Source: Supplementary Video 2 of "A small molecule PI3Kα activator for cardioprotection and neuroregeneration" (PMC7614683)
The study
The authors characterise how 1938 affects PI3Kα, using purified protein, cultured cells and rodent tissues. PI3Kα makes the lipid PIP3 in the plasma membrane. In cells, they follow PIP3 live with a fluorescent biosensor.

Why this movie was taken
It is the vehicle (DMSO) condition, to be compared with cells given 1938. Wild-type A549 human lung carcinoma cells express the GFP-tagged PIP3 biosensor PH-ARNO-I303E x2, shown in greyscale in a single panel. TIRF microscopy images only the thin layer next to the coverslip, including the plasma membrane; brighter signal there means more biosensor. Cells were in serum-free medium for 3 h before imaging. After a baseline, DMSO is added, then BYL719 (0.5 µM), a PI3Kα-selective inhibitor; labels at bottom left show the treatment. Frames are 3 min apart over 2 h (41 frames). The clock is marked "min" but, given this interval, appears to read hours:minutes. Scale bar 11 µm.

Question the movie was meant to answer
Does the biosensor signal at the cell base change over time, after vehicle or after BYL719, and if so when and where?

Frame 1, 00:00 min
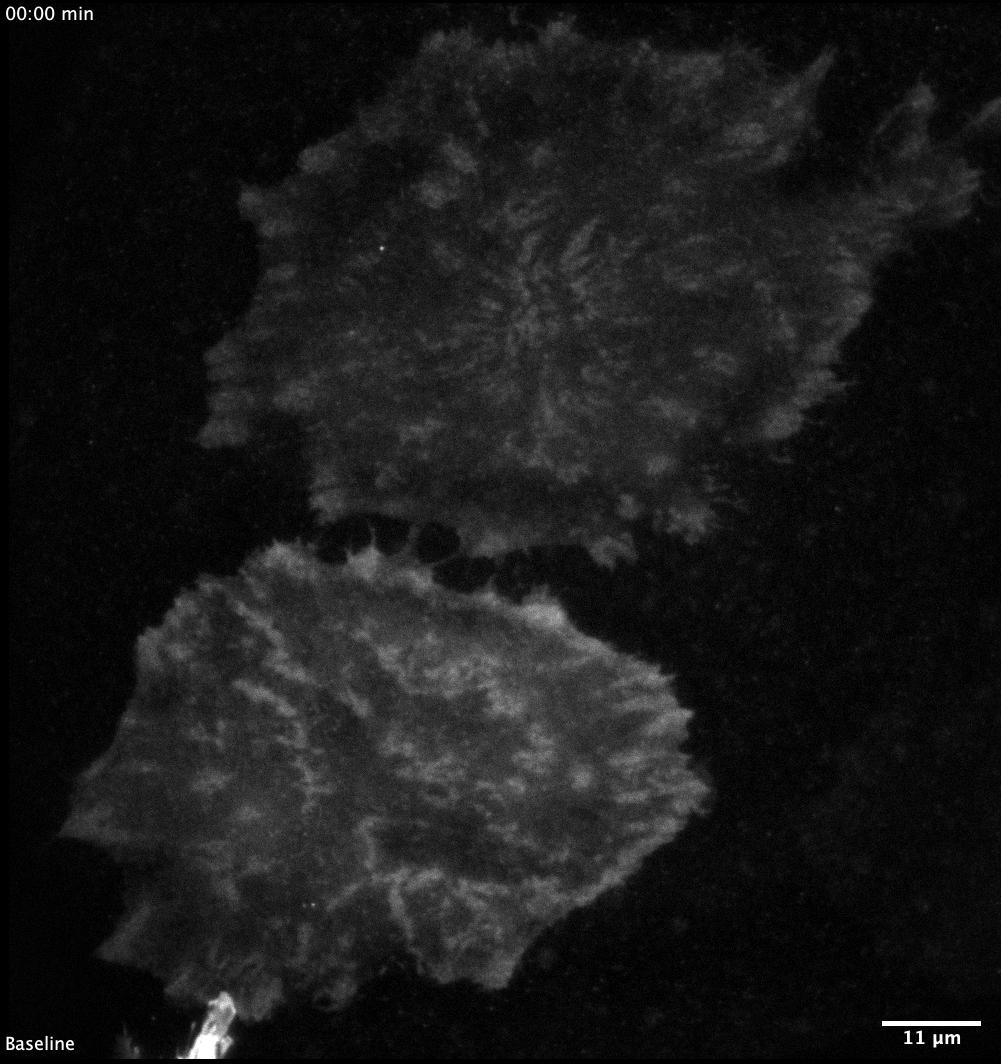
Two well-spread A549 cells sit side by side, each pressing its basal membrane against the glass, where PI3Kα and the lipid phosphatases that oppose it set the level of PIP3. PI3Kα, a p110α catalytic subunit held in check by p85 until p85 binds activated receptors [PMC7617104], normally becomes active when receptors or Ras recruit it to the membrane; it then phosphorylates PIP2 to PIP3, which PTEN and SHIP-type phosphatases remove. The tandem PH-ARNO biosensor shuttles between cytosol and PIP3, so more PIP3 should draw more of it to the base. Vehicle will test whether handling and time alone shift this balance, and BYL719 whether any standing signal depends on PI3Kα activity.

After 3 h without serum, growth-factor drive should be low, though A549 cells carry mutant KRAS, which could sustain some PI3K activity. Both cells show a modest, uneven signal: it rises along scalloped margins, including the lower cell's edge facing its neighbour, and in streaks and patches beneath the cell body. These may be PIP3-rich, but membrane lying closer to the glass or folded would also look brighter. The lower cell is nearly twice as bright overall, probably reflecting biosensor expression as much as PIP3. Thin membrane strands span the gap between the cells.

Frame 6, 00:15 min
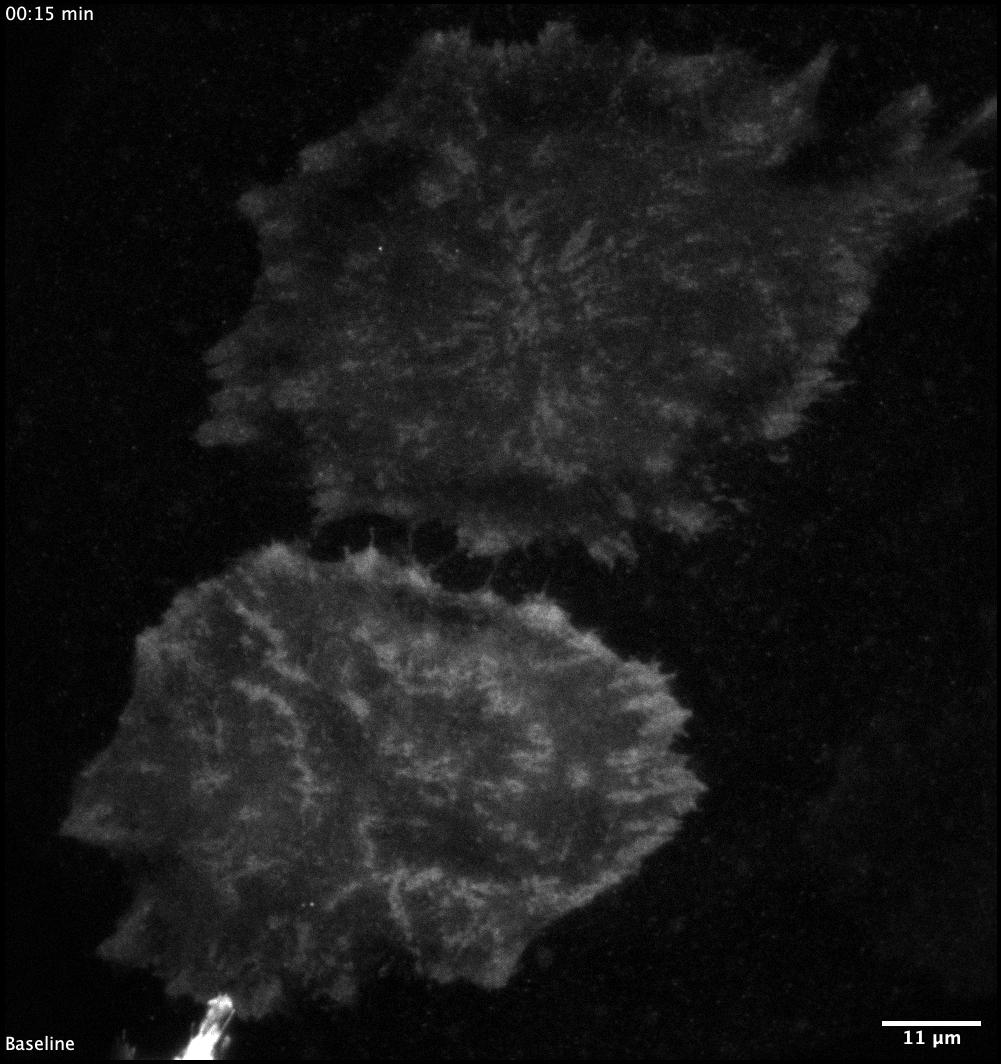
Both cells hold a near-steady state through this untreated stretch: the base gains no clear biosensor signal, and the lower cell's streaks and patches and the upper cell's central radial pattern keep much the same places, with only fine detail shifting. PIP3 typically turns over within seconds to minutes, so marks this persistent would need continual, balanced synthesis and breakdown at fixed sites. Lasting differences in how closely the membrane lies to the glass could explain them more simply. Neither cell dims by more than about 2%, which is within the scatter between frames.

The outlines barely advance or retract, as expected with little growth-factor drive. The one local change is in the lower cell, where a dim band deepens just behind the edge facing its neighbour, losing roughly a fifth of its signal relative to the rest of the base. The membrane there has probably arched slightly off the glass. Small spikes along the same edge and the strands between the cells still change shape, probably through local actin remodelling, without any matching rise in signal across the base.

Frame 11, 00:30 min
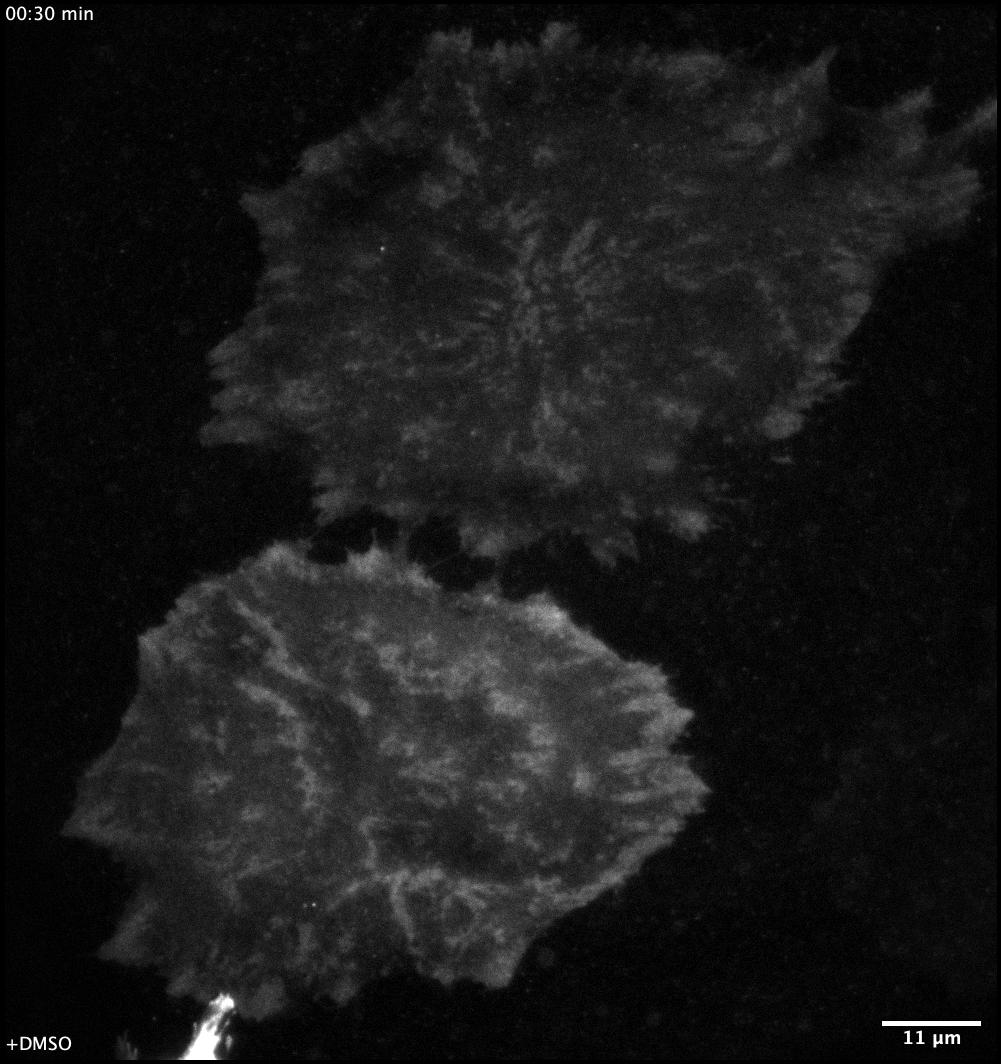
Both cells carry their baseline steady state through 27 minutes, and the first frame labelled DMSO shows no step in biosensor at the base of either cell. Growth factors can raise PIP3 within a minute or two in many cells, so an abrupt response to handling might already show. One frame, at most about 3 minutes after addition, still cannot rule out a slower one.

The main changes are local and start before vehicle. The dim band behind the lower cell's facing edge refills between about 00:24 and 00:30 until it nearly matches the surrounding membrane. The membrane there had probably arched off the glass and has settled back into the TIRF layer; a small local PIP3 gain is possible, but the bright shoulder of the same margin rises by only about a tenth. At the upper cell's far corner, the notch between two pointed projections begins to close as a thin sheet of membrane spreads into it and gains contact with the glass, probably by slow lamellar spreading. The strands and spikes between the cells keep rearranging, while the streaks, patches and upper cell's radial pattern largely hold their places, which still favours stable membrane topography.

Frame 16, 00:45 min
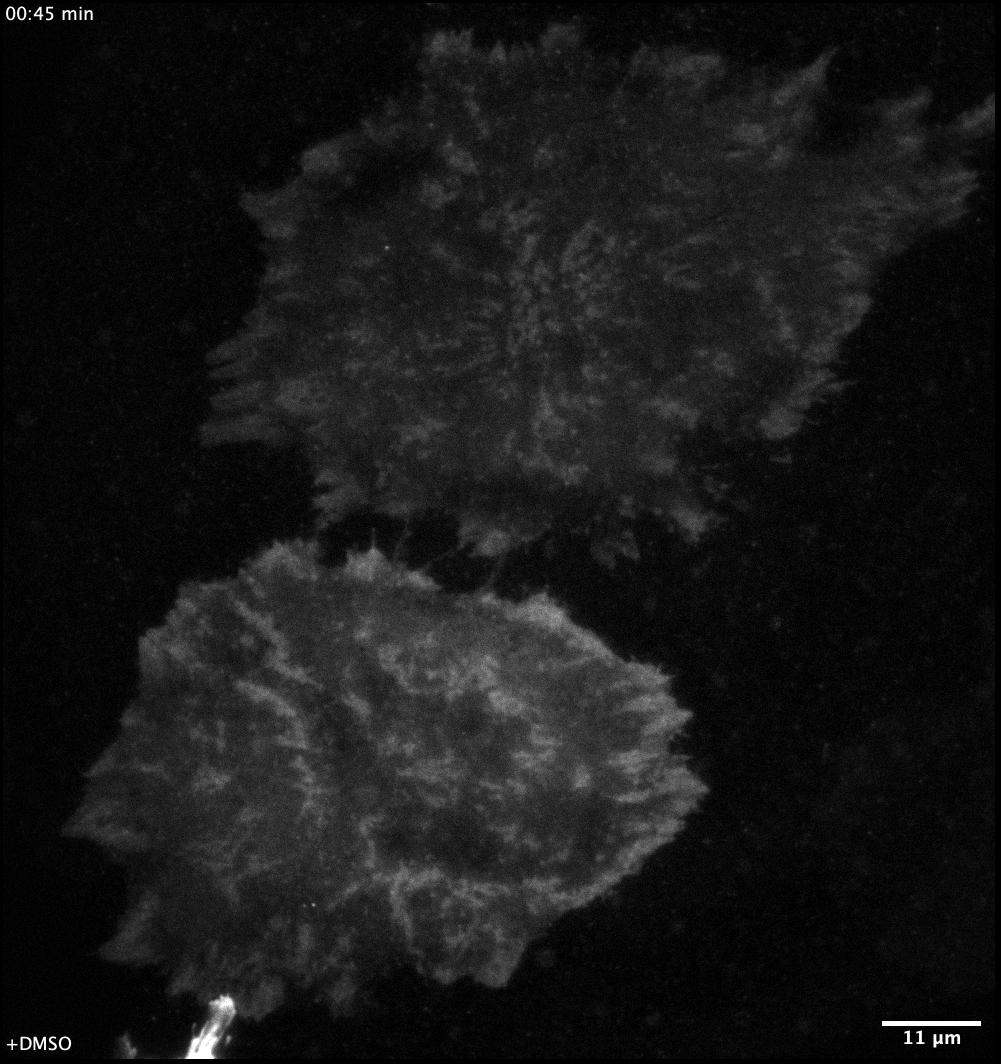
Both cells keep PIP3 at the base near its starting balance through about 15 minutes of vehicle: neither gains biosensor beneath the cell body or along its margins. This extends the absence of an immediate response to a window in which a slower rise, for instance from handling stress or gradual receptor activation, should have begun to show. If anything, both bases look very slightly dimmer. Bleaching or focus drift could account for that, so it is not good evidence that PIP3 is falling.

The lower cell's streaks and patches soften and shift in fine detail but keep their positions, and the upper cell's radial pattern persists, probably because the basal membrane keeps its contours. Fine strands between the cells continue to rearrange while the main outlines barely move, so local actin remodelling probably continues without a detectable PIP3 change. A steady signal does not show how much of it depends on PI3Kα; BYL719 will test that.

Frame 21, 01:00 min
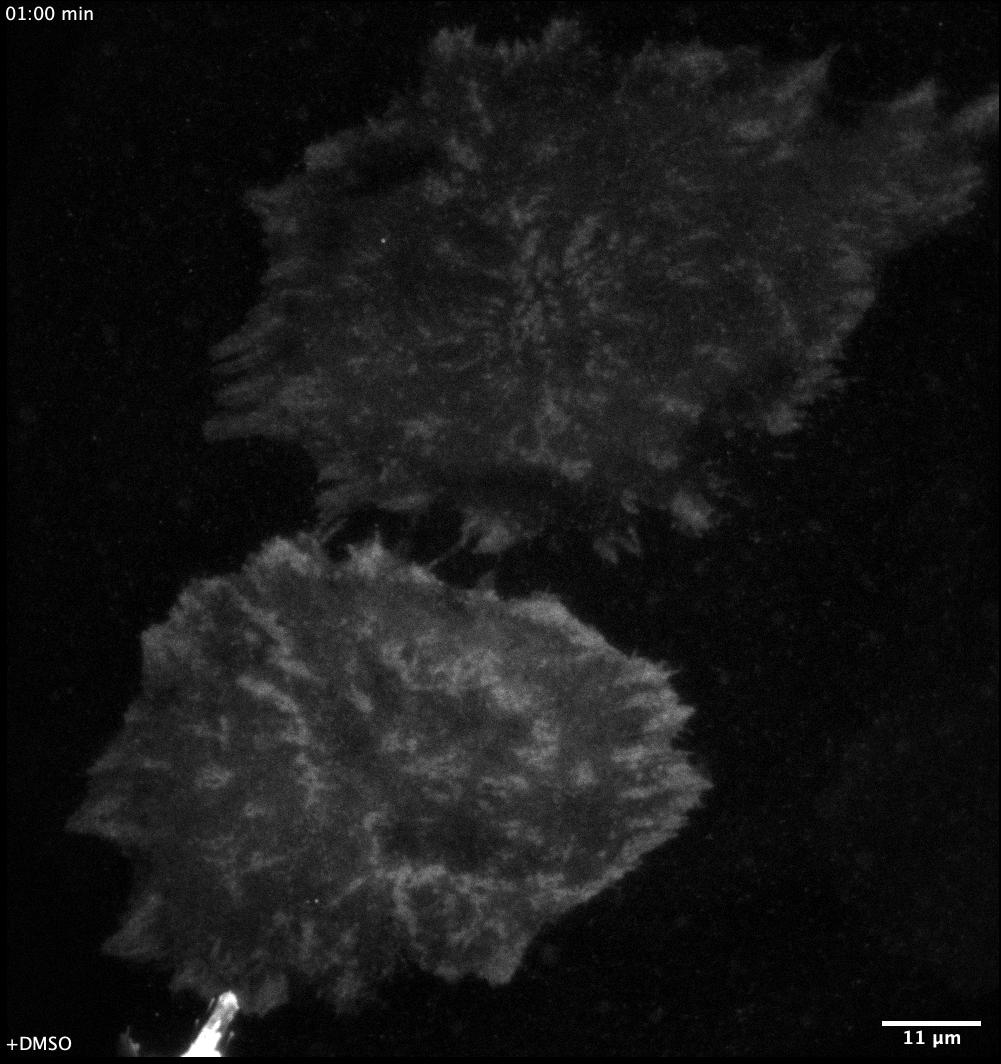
Both cells hold their PIP3 balance through roughly 30 minutes of vehicle, with no sustained biosensor gain beneath the cell body or at the margins. PI3Kα activation by handling or solvent would be expected to have shown by now, so even a slow rise looks unlikely, although a change too small for this sensor remains possible.

The upper cell is what changes. Behind its margin facing the lower cell, a dim band becomes more distinct, and that margin loses about a tenth of its contact area as gaps open between its projections. The membrane there has probably lifted or drawn back slightly from the glass, the reverse of what I inferred earlier in the lower cell; local PIP3 loss is possible, but the rest of the base does not follow. At its far corner the same cell does the opposite, spreading further into the notch between its two pointed projections. One strand between the cells is no longer continuous while another persists, so contacts keep turning over. The lower cell's streaks and the upper cell's radial pattern stay in place.

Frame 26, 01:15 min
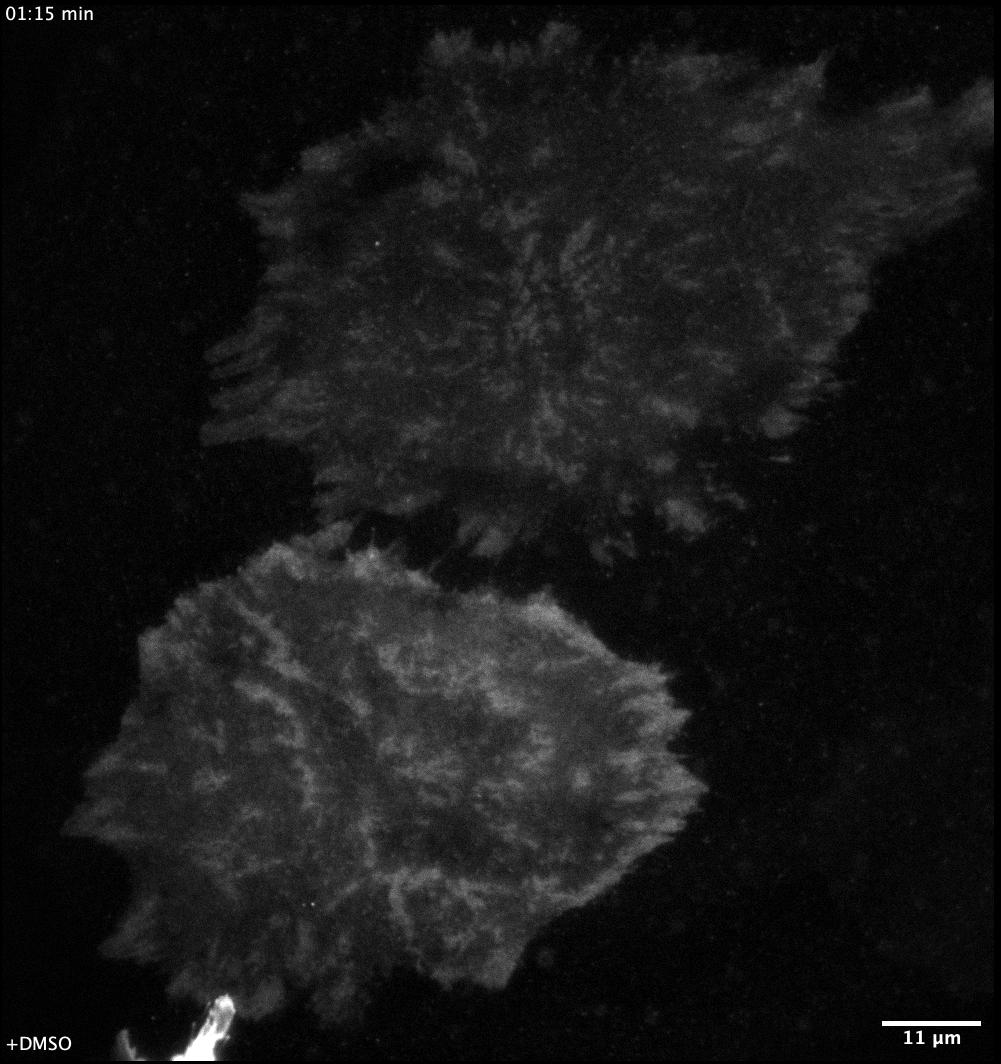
Both cells hold their PIP3 balance through about 45 minutes of vehicle, with no sustained biosensor gain at the base or margins. The slow dimming has almost stopped in both since about 01:00, which gives a usable reference for BYL719: a fall soon after the inhibitor, faster than any drift seen so far, would point to PI3Kα-dependent PIP3. The upper cell is fainter and noisier, so a small loss there would be harder to interpret.

The lower cell's margin facing its neighbour brightens briefly at one spot and then settles back, too short-lived at this sampling to call a PIP3 response. Near the left-hand contact, the lower cell extends a small lobe toward the upper cell along the line of an earlier strand, adding about 7 µm² of contact, probably by local actin-driven protrusion, without a wider rise in signal. At the upper cell's far corner the notch is now mostly filled by spreading membrane. Its dim band persists and some central radial streaks rearrange, so its basal membrane is probably remodelling gently rather than staying fixed in fine detail.

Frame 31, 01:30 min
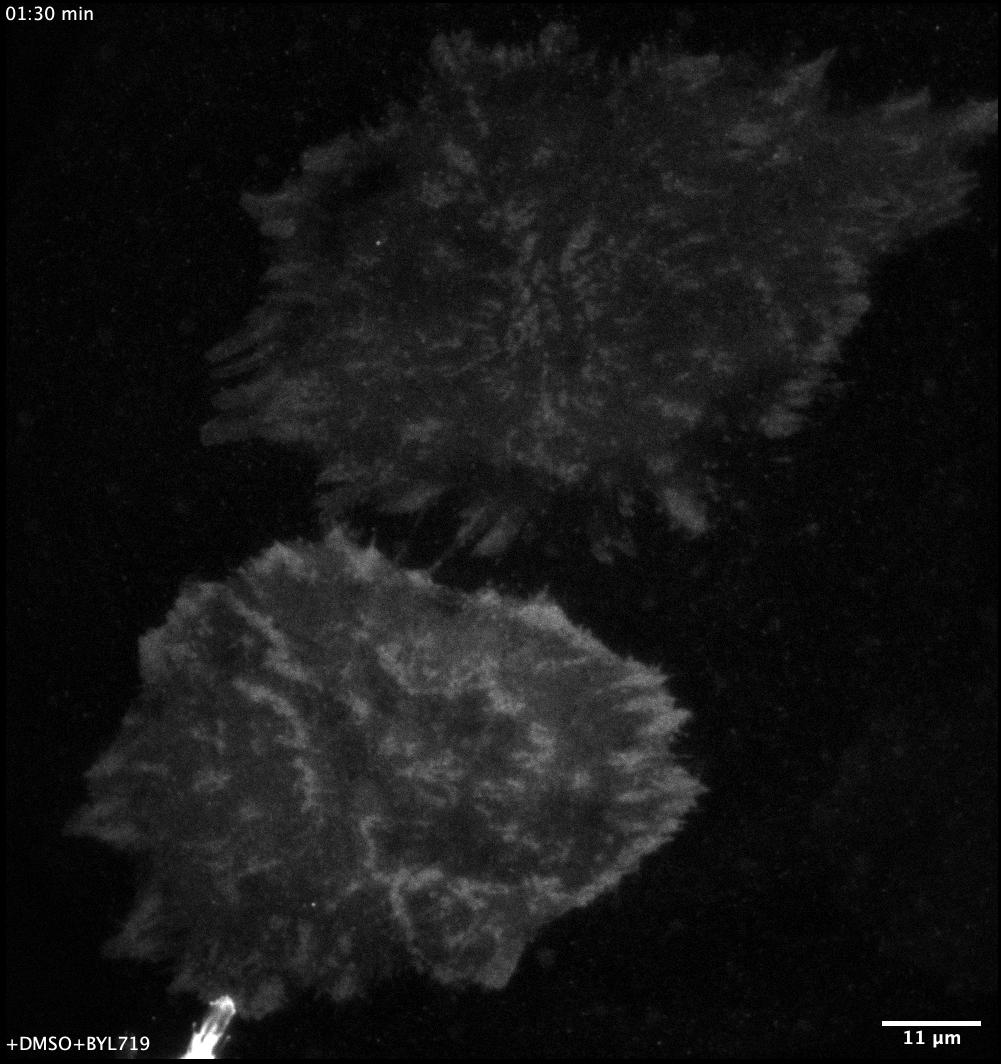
Both cells reach the end of nearly an hour of vehicle in a steady state, and the first frame labelled BYL719 brings a small drop in biosensor at the base. The lower cell loses about 4% in this single frame, the largest step it has made, whereas its signal had been nearly flat for half an hour and the DMSO addition caused no step. The upper cell falls by a similar amount, but closer to its noise. PI3K inhibitors can lower PIP3 within minutes in many cells, because phosphatases keep removing it once synthesis stops, so a small standing PI3Kα-made pool may be starting to go. The fall is clearest in the smoother membrane between the lower cell's streaks; the streaks, patches and margin change less. One frame cannot yet separate this from a disturbance caused by the addition.

The contact zone keeps remodelling, starting before the inhibitor. The lower cell's new lobe merges with the neighbouring spike, filling the hollow in its edge and advancing that margin toward the upper cell. A fine strand between the cells becomes clearer, and a small dim patch opens behind the lower cell's facing edge, where the membrane has probably lifted slightly again.

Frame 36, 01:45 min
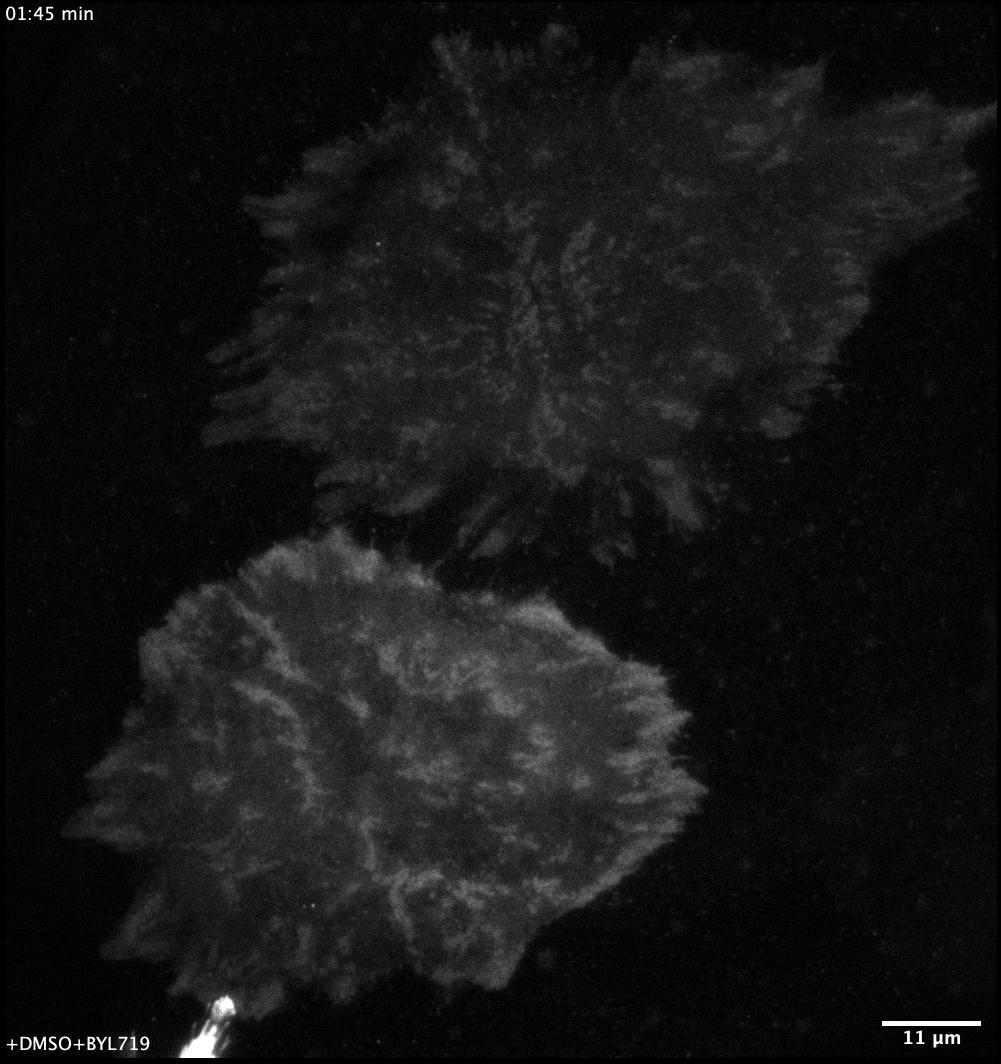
Both cells keep most of their basal biosensor through about 15 minutes of BYL719, but the small drop at addition has not recovered and has deepened. The lower cell now sits about 6% below its level just before the inhibitor and the upper cell about 8% below, compared with drifts of only 1–4% over the previous half hour. That timing fits the loss of a small PIP3 pool made by PI3Kα, although two cells and a slow background drift leave room for an addition effect. Because PIP3 turns over quickly, a large pool should have collapsed by now. The lower cell's streaks, patches and margin keep their positions, so much of the signal is probably sensor that does not depend on PI3Kα: unbound sensor near the glass, shaped by membrane topography, or sensor on PIP3 from other isoforms. A related tandem PIP3 sensor is prominently cytosolic in serum-starved HEK293A cells [PMC12293965].

The contact zone still remodels: the fine strand between the cells fades, dim gaps between the upper cell's facing projections become more distinct, and the small dim patch behind the lower cell's facing edge comes and goes. Local membrane lifting and actin rearrangement probably explain these changes, which began before the inhibitor.

